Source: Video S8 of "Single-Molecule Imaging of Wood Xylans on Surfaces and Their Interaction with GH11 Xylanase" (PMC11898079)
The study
The authors use high-speed atomic force microscopy (HS-AFM) to image xylan from birchwood and beechwood on surfaces of different charge in liquid, and test how it responds to an endoxylanase. No cells are filmed.

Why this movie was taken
It is a zoomed-in view of birchwood xylan (BIX) assemblies on mica treated with APTES (AP-mica, expected to be weakly positively charged), with GH11 xylanase from Neocallimastix patriciarum (about 11.8 nM) in 100 mM sodium phosphate buffer, pH 6. Single panel, tapping mode, no fluorescent label: colour reports height, from 0 (black) to 9 nm (white). Scale bar 10 nm. The printed clock runs from 0 to 417.75 s, about 1 s per distinct frame. The enzyme was added during measurement, but when relative to 0 s is not stated. No labels say which objects are xylan or enzyme. Horizontal streaks can come from fast-moving molecules, and the tip may itself disturb the sample.

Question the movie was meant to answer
Do the size and shape of the xylan assemblies change over time with xylanase present, and if so, how?

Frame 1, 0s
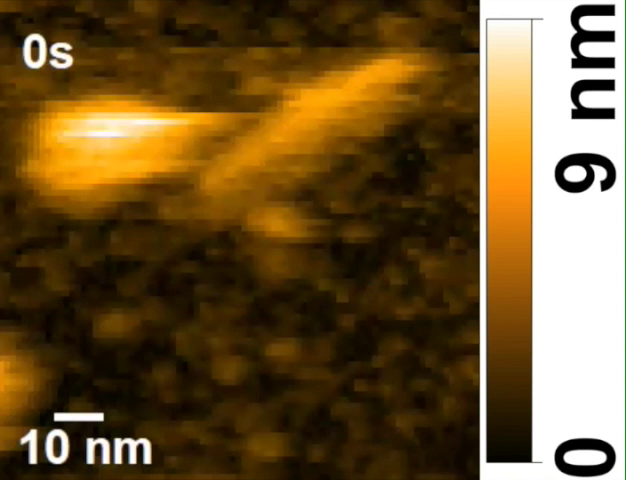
Birchwood xylan is a chain of β-1,4-linked xylose carrying occasional 4-O-methylglucuronic acid groups. These acidic groups are negatively charged at pH 6, which probably helps hold the polymer on the weakly positive AP-mica. Poorly substituted stretches of xylan tend to associate with one another, so the polymer can form multichain assemblies. GH11 xylanases are small, compact proteins, a few nanometres across, that grip several xylose units in a cleft and hydrolyse bonds within the chain. They prefer unsubstituted stretches, so packing and side groups could both limit attack. The experiment asks whether the enzyme shortens, thins or disperses these assemblies.

At clock 0 the presumed xylan is still in large assemblies: a straight rod roughly 50 nm long and several nanometres high lies next to a bulkier mass that reaches the top of the 9 nm scale. A single xylan chain is under 1 nm thick, so both must contain many chains, although tip broadening exaggerates their widths. The streaked, sharply cut upper edge of the mass suggests loosely held material moving under the scan. Smaller particles near the rod's lower end and on the surrounding surface could be xylan fragments or enzyme. Since the time of enzyme addition is unknown, this may not be an undigested starting state.

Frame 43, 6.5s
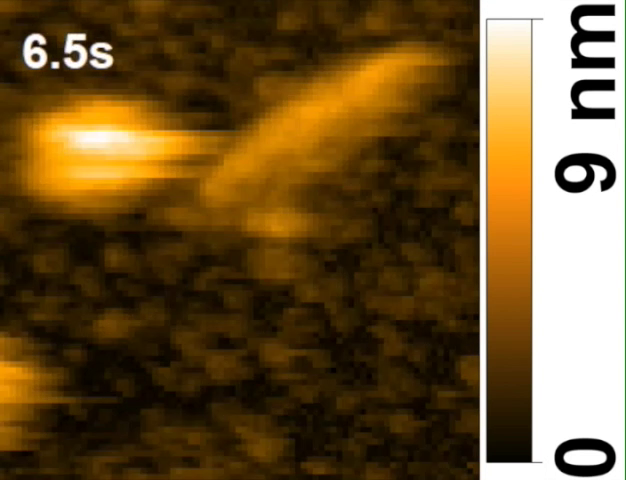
The xylan assemblies keep their overall form over these 6.5 s, with no clear sign of net digestion. The rod holds its length, straightness and height, and the small particle by its lower end stays put, so both seem firmly held to the surface. Individual cuts could still go unseen: in a bundle of many chains, a cleaved chain probably stays in place through contacts with its neighbours, and at about 12 nM enzyme productive encounters may be infrequent.

The bulky mass varies most. Its side facing the rod streaks differently from scan to scan and looks more compact now, but this is within the flicker. Loose chains or bound enzyme could cause it; however, the assembly at the edge of the field trails the same way, so the tip failing to track down steep sides is equally plausible, weakening my earlier reading of the streaks as loosely held material.

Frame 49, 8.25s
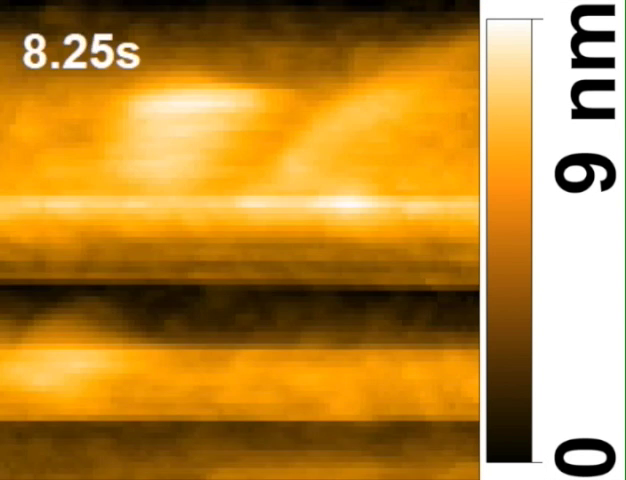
The xylan assemblies appear to come through a disturbance of the whole measurement intact, with no sign that the enzyme has abruptly changed them. Until 7.5 s the rod and mass are as before. At 8.25 s whole scan lines jump in height, bare surface included, so neither the apparent thickening nor the dark band is added or lost polymer. The mass, the rod, the particle by its lower end and the assembly at the field's edge all shift together by roughly 12 nm and keep their arrangement. That points to the sample moving relative to the tip, rather than xylan gliding over the surface, and suggests the assemblies stay anchored.

Adding enzyme solution could jolt the tip this way, but so could a mechanical knock or feedback upset; the frames cannot tell. If this is the injection, the earlier stability was a pre-enzyme baseline rather than slow digestion or resistance to xylanase.

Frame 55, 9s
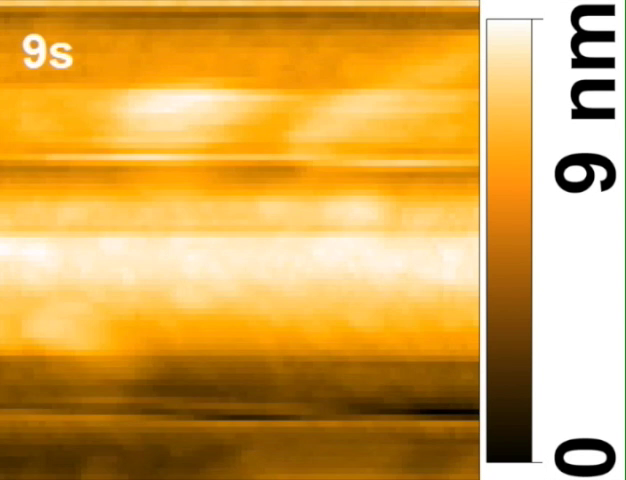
The xylan assemblies appear to persist through a disturbance that is still under way, but this scan cannot show whether the xylanase has altered them. The bulky mass and the slanting rod remain recognisable side by side, and the likely particle near the rod's lower end and the assembly at the field's edge can still be made out. Broad bands that raise or lower xylan and bare surface together are changes in the height reference, not xylan swelling, coating or loss.

The mass and rod look shorter, and the edge assembly lies closer to the mass, probably because the sample is still shifting relative to the tip within each scan. Enzyme cuts would not be expected to change so many separate assemblies and the background at once. Liquid added with the enzyme remains a possible cause, but any test for digestion must wait until the baseline settles.

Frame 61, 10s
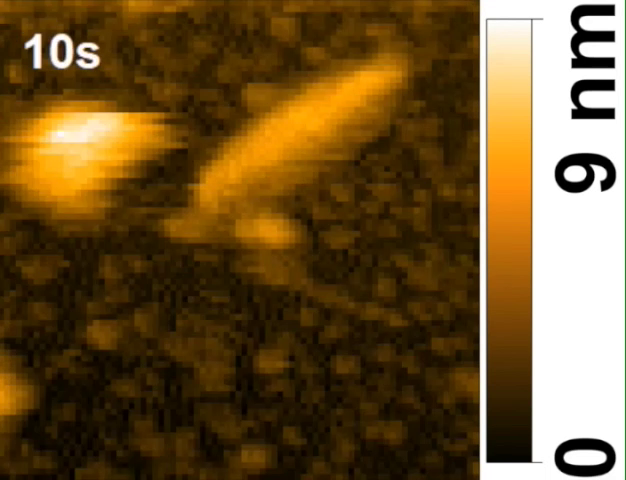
The xylan assemblies have come through the disturbance without visible breakage or dispersal. With the height reference settled, the rod is again straight and continuous, about mid-scale in height, beside the taller mass, with the particle near its lower end and the assembly at the field's edge in much the same arrangement. The shortened look at 9 s was therefore scan distortion, not cleavage. Surviving the jolt together suggests that many chain-to-chain and surface contacts hold each bundle.

A faint, thin strand runs from the particle away from the rod, barely above the surface. It could be one or a few xylan chains lying flat, but the disturbed scans cannot show whether it is newly exposed. The low bumps around it could be short xylan, adsorbed xylanase or APTES roughness. If enzyme entered during the jolt, this is an early reference for later digestion; an unchanged bundle after about a second would say little about its activity.

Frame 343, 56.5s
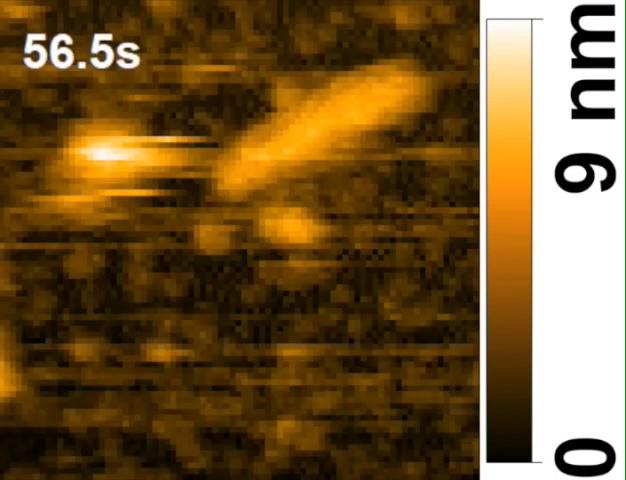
The bulky xylan assembly is now losing material from its flanks, the first change larger than its scan-to-scan flicker. It keeps most of its breadth until about 37 s, is clearly smaller from 41.5 s, looks broad once more at 55 s, and by 56.5 s is a compact core with low, streaked remnants where its lower side had been. The last scans are noisy across the field, but the shrinkage began in cleaner ones. The tallest point tops the height scale in every scan, so that alone says little; but the core still stands about one and a half times as high as the rod, as at 10 s, so loss is mainly sideways.

The rod keeps its height relative to the surface texture but shortens from about 51 to 46-47 nm, mostly as its outer end draws back. The low material at its inner end parts from it and by 41.5 s is a separate dim particle. This fits GH11 xylanase cutting accessible, loosely packed chains and exposed ends first until fragments detach, with dense packing probably shielding the rod's body. A sharpening tip could trim apparent length too. Loosely held xylan at the mass's edge, which I had downgraded, now looks more plausible. Without an enzyme-free comparison here, scraping by the tip, alone or helping to remove weakened material, remains possible.

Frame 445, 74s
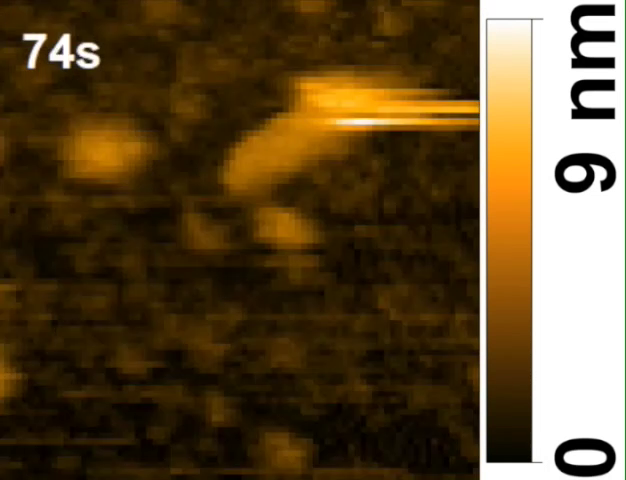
The bulky assembly collapses within about two seconds to a low, resistant core, while the rod's outer half looks disturbed in the last scan. By 57.5-58.25 s the mass is only about 15 nm across and no higher than the rod, which it had overtopped by about half at 56.5 s. The rod and surface bumps brighten together at this moment, so the display has probably been restretched because its tallest object shrank; the rod did not grow. The core has therefore lost about a third of its height as well as its flanks. The low remnants beside it are gone by 60 s, and its outline then only fluctuates. So abrupt a loss suggests a loosened upper mass detaching as a piece, perhaps after GH11 xylanase cut its tethers or the tip pushed it off, leaving a denser or better-anchored base.

The rod is 2-3 nm shorter by 70.75 s than at 60 s. At 74 s its half nearest the particle holds its place, but the far half loses its tapered outline, with material outside its former upper edge streaking away along the scan. That segment may have loosened or been pushed by the tip, though poor tip tracking could also contribute; one scan cannot establish cleavage. The core, rod, particle and background all look lower together, so their dimming is a measurement change rather than digestion.

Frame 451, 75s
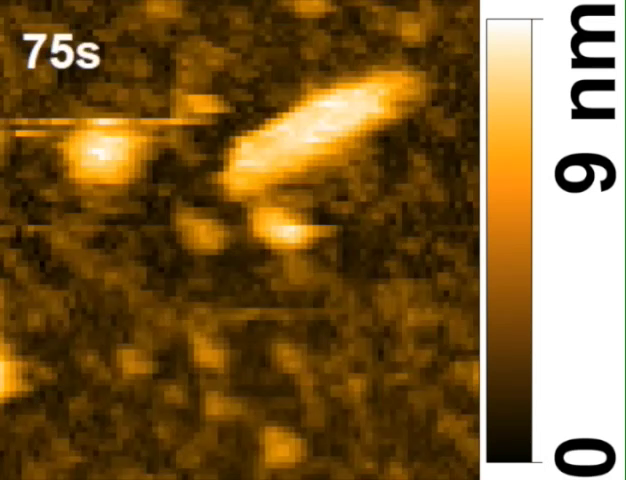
The rod was not broken: one scan later it is again a single, straight, tapered bundle, with its outer half back in line with the half that had held its place. The apparent loosening at 74 s was therefore most likely poor tip tracking, or material briefly caught under the tip, and I withdraw it as a sign of cleavage. A bundle that had truly been cut through and dragged aside would be unlikely to realign within a second.

The rod, core and particle all regain height together, and low particles on the surface sharpen too, so this is recovery of the measurement, not xylan regrowth or enzyme coating. The core keeps its reduced outline, which supports real loss of its loose flanks earlier. The rod's persistence fits densely packed chains that GH11 xylanase can hardly enter, although internal cuts could stay hidden. A streak beside the core's upper edge could be a mobile fragment or enzyme, or a tracking error.

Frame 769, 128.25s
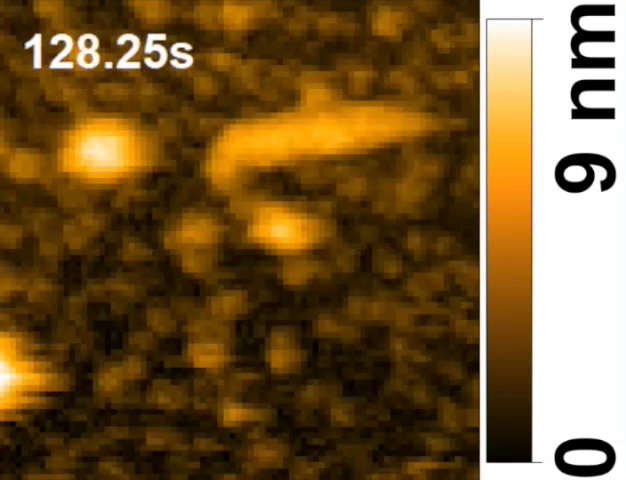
The rod now begins to change in its own right: it swings abruptly on the surface, lowers, narrows and finally hooks at one end. Between 100 and 100.75 s, within about one scan, it turns by roughly 10 degrees, and tilts a little further by 119.25 s. Its outer end moves about 7 nm and its inner end about 4 nm the opposite way, so it turned about a point nearer the inner end, keeping its length of about 43 nm. The core and nearby particle hold their places, so this is not sample drift.

A projection on its former upper flank stays behind as the rod swings away, perhaps a chain bundle still anchored to the surface. The rod as tall as the particle until then falls below it, and is about a quarter to a third lower relative to core, particle and surface texture by 119-128 s. Three references agree, so the thinning is real, not a change of display scale. By 128.25 s the inner end hooks toward the particle, suggesting a more flexible bundle or a few loose chains.

GH11 xylanase may be cutting exposed chains, thinning the bundle and releasing surface contacts before severing it. This weakens my earlier view that dense packing largely protected the rod. Repeated tip pushing could also rotate and bend it, perhaps more easily after digestion.

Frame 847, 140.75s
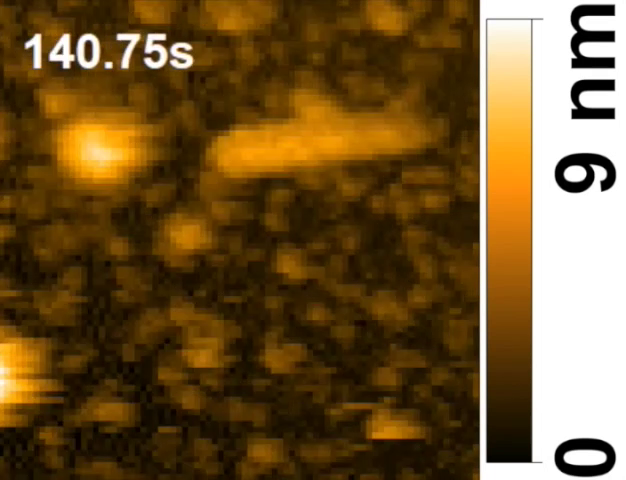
The xylan loses two pieces in different ways: the hook at the rod's inner end fades first, then the neighbouring particle leaves whole. The hook is still present at 130 s, but by 132.5 s the rod ends bluntly, with only faint, low material below it. The rest keeps its line and nearly its full length, so the hook was probably a few loose chains peeling from the end rather than the whole bundle bending, as I suggested at 128.25 s. GH11 xylanase may have cut those exposed chains, or they may have shifted or lain down flat.

The particle holds its place and height through 139.25 s, then is gone by 140.75 s. So abrupt a loss fits release of its last surface contacts better than gradual digestion. A sharply cut, streaked object newly present farther from the rod could be this particle in transit, though its identity is unproven. Tip pushing could have dislodged it, but the dimmer particle beside it, the core and the rod all stay put.

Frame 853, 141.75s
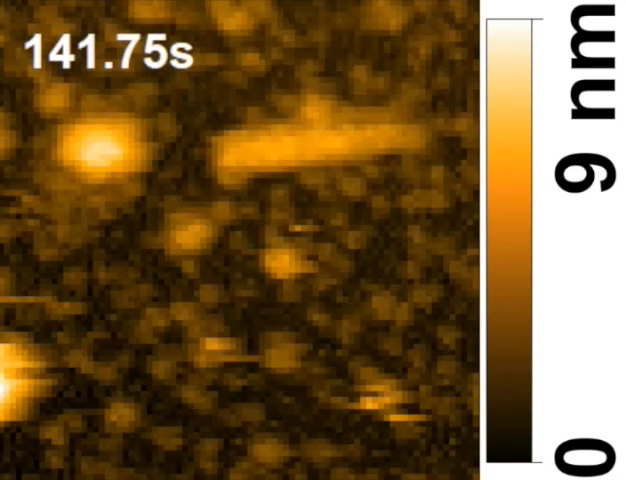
Small, weakly bound material is moving on the surface, while the larger xylan bundles stay put. The streaked object I suggested might be the departed particle is now a few short, offset streaks slightly closer to the rod, so it probably shifted while the tip crossed it. New streaks, only one or a few scan lines thick, appear at two other places, and a low bump below the rod becomes distinctly taller. With several mobile pieces present, tracing any one of them to the lost particle is less secure.

They could be xylan fragments hopping between weak surface contacts, or xylanase briefly adsorbing; tip broadening blurs a size distinction. The taller bump could be a piece landing on material already there, but one scan cannot show that it stays. Tip dragging could also move them.

The rod, its side projection, the core and the remaining dim particle are essentially unchanged, so no new cleavage is evident in this second.

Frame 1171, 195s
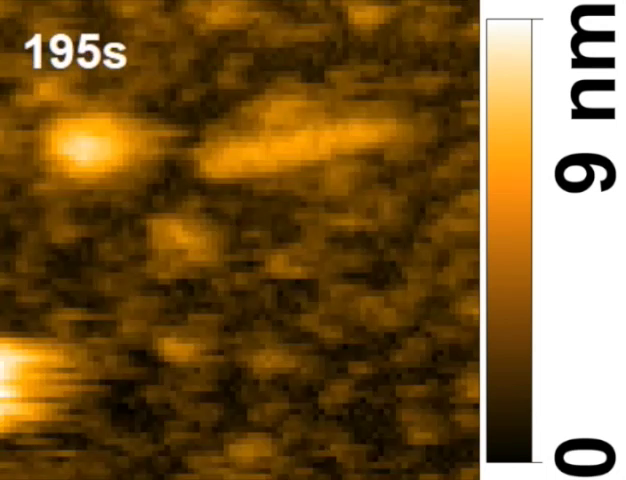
The larger xylan bundles resist further breakdown over these 53 s, while the weakly held pieces around them come and go. The core keeps its outline, and the rod nearly its length and height, tilting only slightly more. Their dips at 150.75 and 186 s are shared with the background and reverse, so they are not erosion. This slow phase fits GH11 xylanase having removed the accessible chains and now meeting dense or substituted xylan, although enzyme loss or undetected internal cuts remain possible.

The bump that grew below the rod is already low by 150.75 s, favouring brief adsorption over stable growth. The streaked mobile object is gone then too; another streaked patch at 160 s does not last.

The remaining dim particle becomes broader and less compact from 168.5 s, and low material beside the rod's projection looks wider at 195 s. Chains may be loosening there, but the core and edge assembly also trail more along the scan, so a contaminated tip or poorer tracking could produce this spread.

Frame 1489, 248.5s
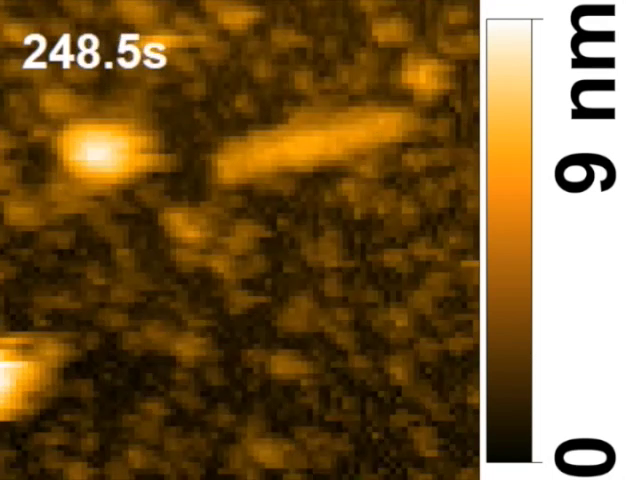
The rod swings toward its side projection, which then disappears, while the main bundle survives. Around 199-201 s the rod tilts by about 6 degrees toward the projection and keeps the new angle. The projection is still distinct at 212.5 s and recognisable in the poorly tracked scan at 221.75 s, shrinks to a faint flank by 230 s, and is essentially gone by 239.25 s, leaving a smooth rod at 248.5 s, about as long as at 195 s. This fits the pattern at the core, where loosely held outer xylan went first: GH11 xylanase may have cut these exposed chains until they detached. However, because the rod had moved up against the projection beforehand, that material could have packed against it, or the tip could have swept it away.

The core keeps its size and height, so it remains resistant. The dim particle's spread does not progress, and the edge assembly trails less in the clearer scans, so the broadening at 195 s was probably mostly poor tracking. A compact particle newly appears beyond the rod's outer end at 248.5 s; it could be a xylan fragment or adsorbed enzyme, and nothing links it to the lost projection.

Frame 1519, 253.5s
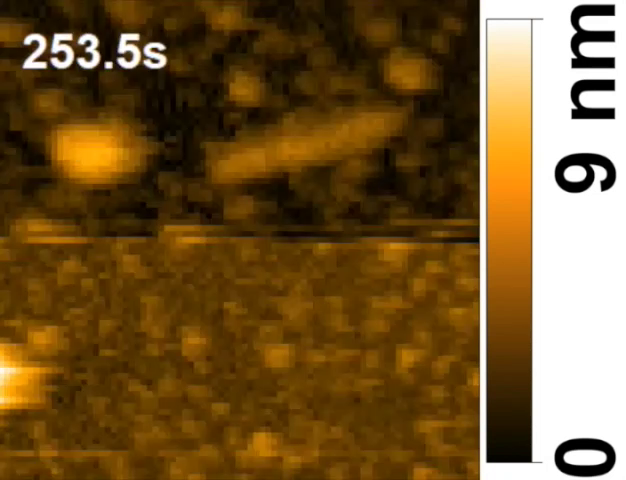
A small piece separates from the rod's flank while the main xylan bundle stays whole. A low bulge appears on the upper flank at 249.25 s, stands out as a side knob by 250.25 s, and is still joined at 251 s. It then draws away, barely touching at 252.75 s and lying clear as a compact particle at 253.5 s. The knob lies on the flank where the side projection vanished, so that material may have been packed against the rod rather than lost, as I favoured at 248.5 s.

GH11 xylanase could have cut the chains tethering it, letting a fragment peel off. The piece could instead be a mobile fragment or enzyme that docked briefly, or the tip may have pulled it free.

The rod keeps its length and a smooth edge, and the particle beyond its outer end persists. A streaked object on the far side of the rod, present from 250.25 s, adds to the mobile pieces. At 253.5 s a mid-scan height-reference jump makes the dimmer rod and core no evidence of thinning.

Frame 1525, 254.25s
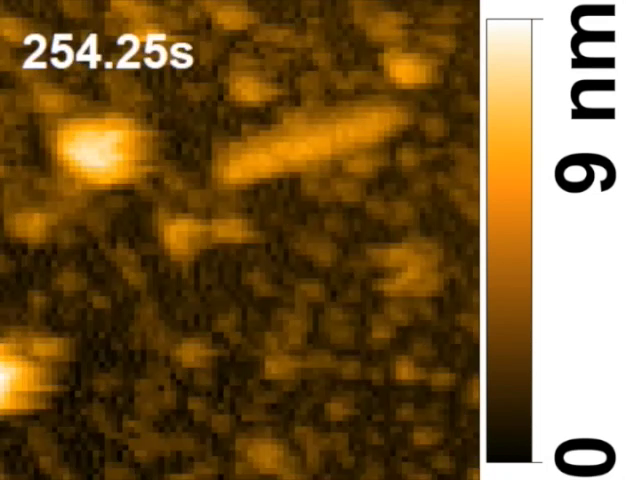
The piece that left the rod's flank stays separate for another scan, which supports real detachment rather than a momentary tracking error. It remains a compact particle in nearly the same place, trailing slightly along the scan, so it has probably settled into weak contact with the surface. The parent bundle keeps its length and straight outline, so losing the piece did not visibly destabilise it. That fits a peripheral xylan fragment freed by GH11 cutting, but docked enzyme or tip removal would look the same.

The rod, core and particle beyond the rod's outer end all regain height as the reference settles, confirming that their dimming was not digestion.

Below the rod's inner end, the dim particle now has a low, elongated neighbour almost touching it. This could be a mobile fragment that has landed there, or chains spreading from the particle, but the height jump crossed this spot in the last scan, so its arrival cannot be timed. A diffuse patch farther out, on the same side of the rod, is similarly uncertain.

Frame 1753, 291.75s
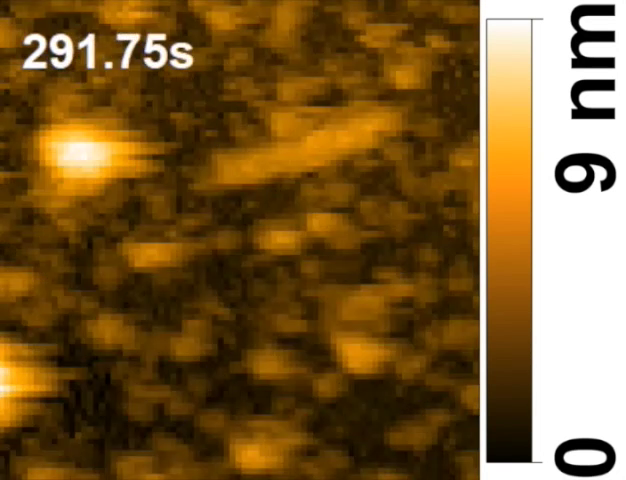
The rod's flank recaptures a piece while the rod itself becomes lower. The separated piece is still clear at 255.25 s, gives way to a streaked patch near the flank at 256.75 s, and a knob stands on that flank again at 258.5 s. It is faint at 260.25 s, distinct at 266.75 and 273.5 s, then persists as a lower, broader shelf through 291.75 s. This return suggests that the flank is sticky, perhaps through exposed xylan chains, so the earlier separation need not have followed GH11 cleavage. The returning material could be the same piece, another fragment or enzyme.

The rod drops further, from a little over half the core's height at 254 s to about 0.45 of it by 280-291 s; it had matched the core around 60 s. It also falls against the surface texture, so real thinning is now likely. Its inner end tapers into low material and its length is near 40 nm. GH11 xylanase stripping chains from the bundle would fit, as would tip wear on a weakened rod. Around 288-289 s it briefly tilts about 8 degrees more, then returns.

The long-lived dim particle below the rod's inner end has left its place by 260.25 s, and different low particles occupy that region later. They could be fragments hopping between weak contacts, but the tip may move them. The core remains tall, with a low skirt on its lower side from 273.5 s: chains may be spreading there, though increased trailing makes poorer tip tracking plausible.

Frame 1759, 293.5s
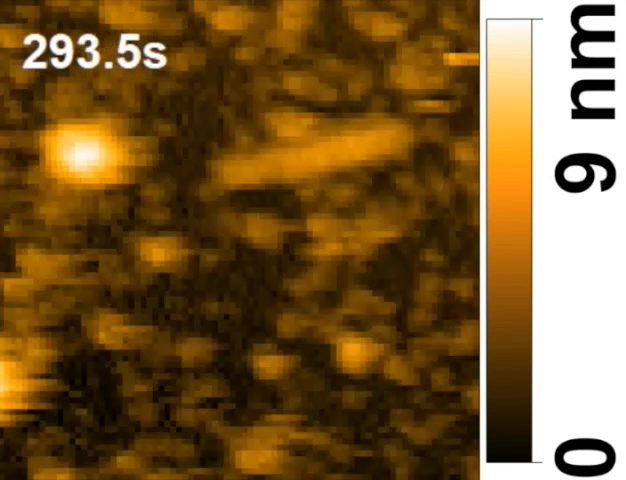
The rod seems able to pivot on the surface as an intact bundle. Its tilt barely changes by 292.75 s, then at 293.5 s its outer half lies a few nanometres further from the flank carrying the shelf, with its length and height kept. The core and the compact particles farther below hold position, so this is not whole-sample drift. It suggests few firm contacts along the outer half, which GH11 xylanase may have reduced, although a tip push could swing it and one scan cannot show that the new angle lasts.

The shelf stands out as a knob at 292.75 s, then stays in place but lower as the rod swings off it. It may therefore be held partly by the surface.

The core's trailing and skirt largely disappear, so I now favour poor tip tracking over spreading chains there. Below the rod, small particles shift and blur, and the one beyond its outer end turns diffuse beside brief streaks, consistent with mobile fragments or enzyme. No new cut is evident.

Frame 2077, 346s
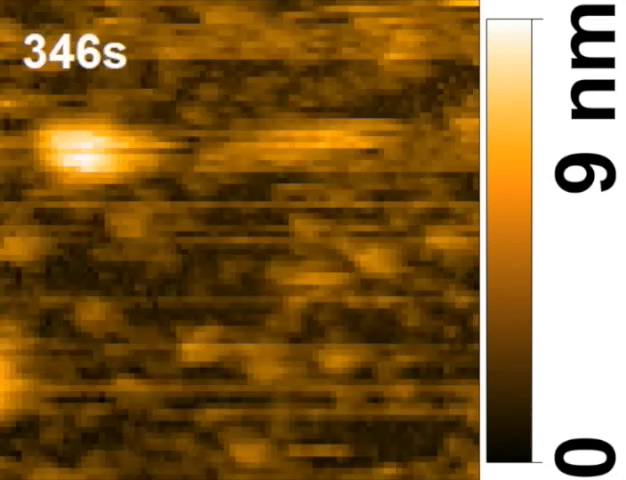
The rod rocks once before settling in its new position. The swing at 293.5 s does not hold: at 294.25 s the rod is steep again, and by about 296 s it has flattened to an angle it then keeps through 337.75 s within a few degrees. The core stays put, so this is real pivoting of an intact xylan bundle, which seems able to move between orientations before one is held. Its apparent height and width vary from scan to scan, but on average it stays just under half the core's height and about 39 nm long. The thinning seen by 291.75 s is therefore neither reversed nor clearly continuing, while the core keeps its size. If GH11 xylanase is still working on either bundle, its net effect over these 50 s is small.

The flank knob stays beside the rod through 337.75 s, suggesting stable contact there. Below the rod, the diffuse patch gives way to smaller bumps, and a particle first seen at 319.25 s is streaked at 328.5 s and then compact, as if a fragment, or possibly enzyme, landed and settled. A serrated object at 328.5 s near the edge assembly does not stay.

At 346 s line-by-line height jumps smear rod and background together, so the rod's ragged outline and the missing knob are not evidence of cleavage.

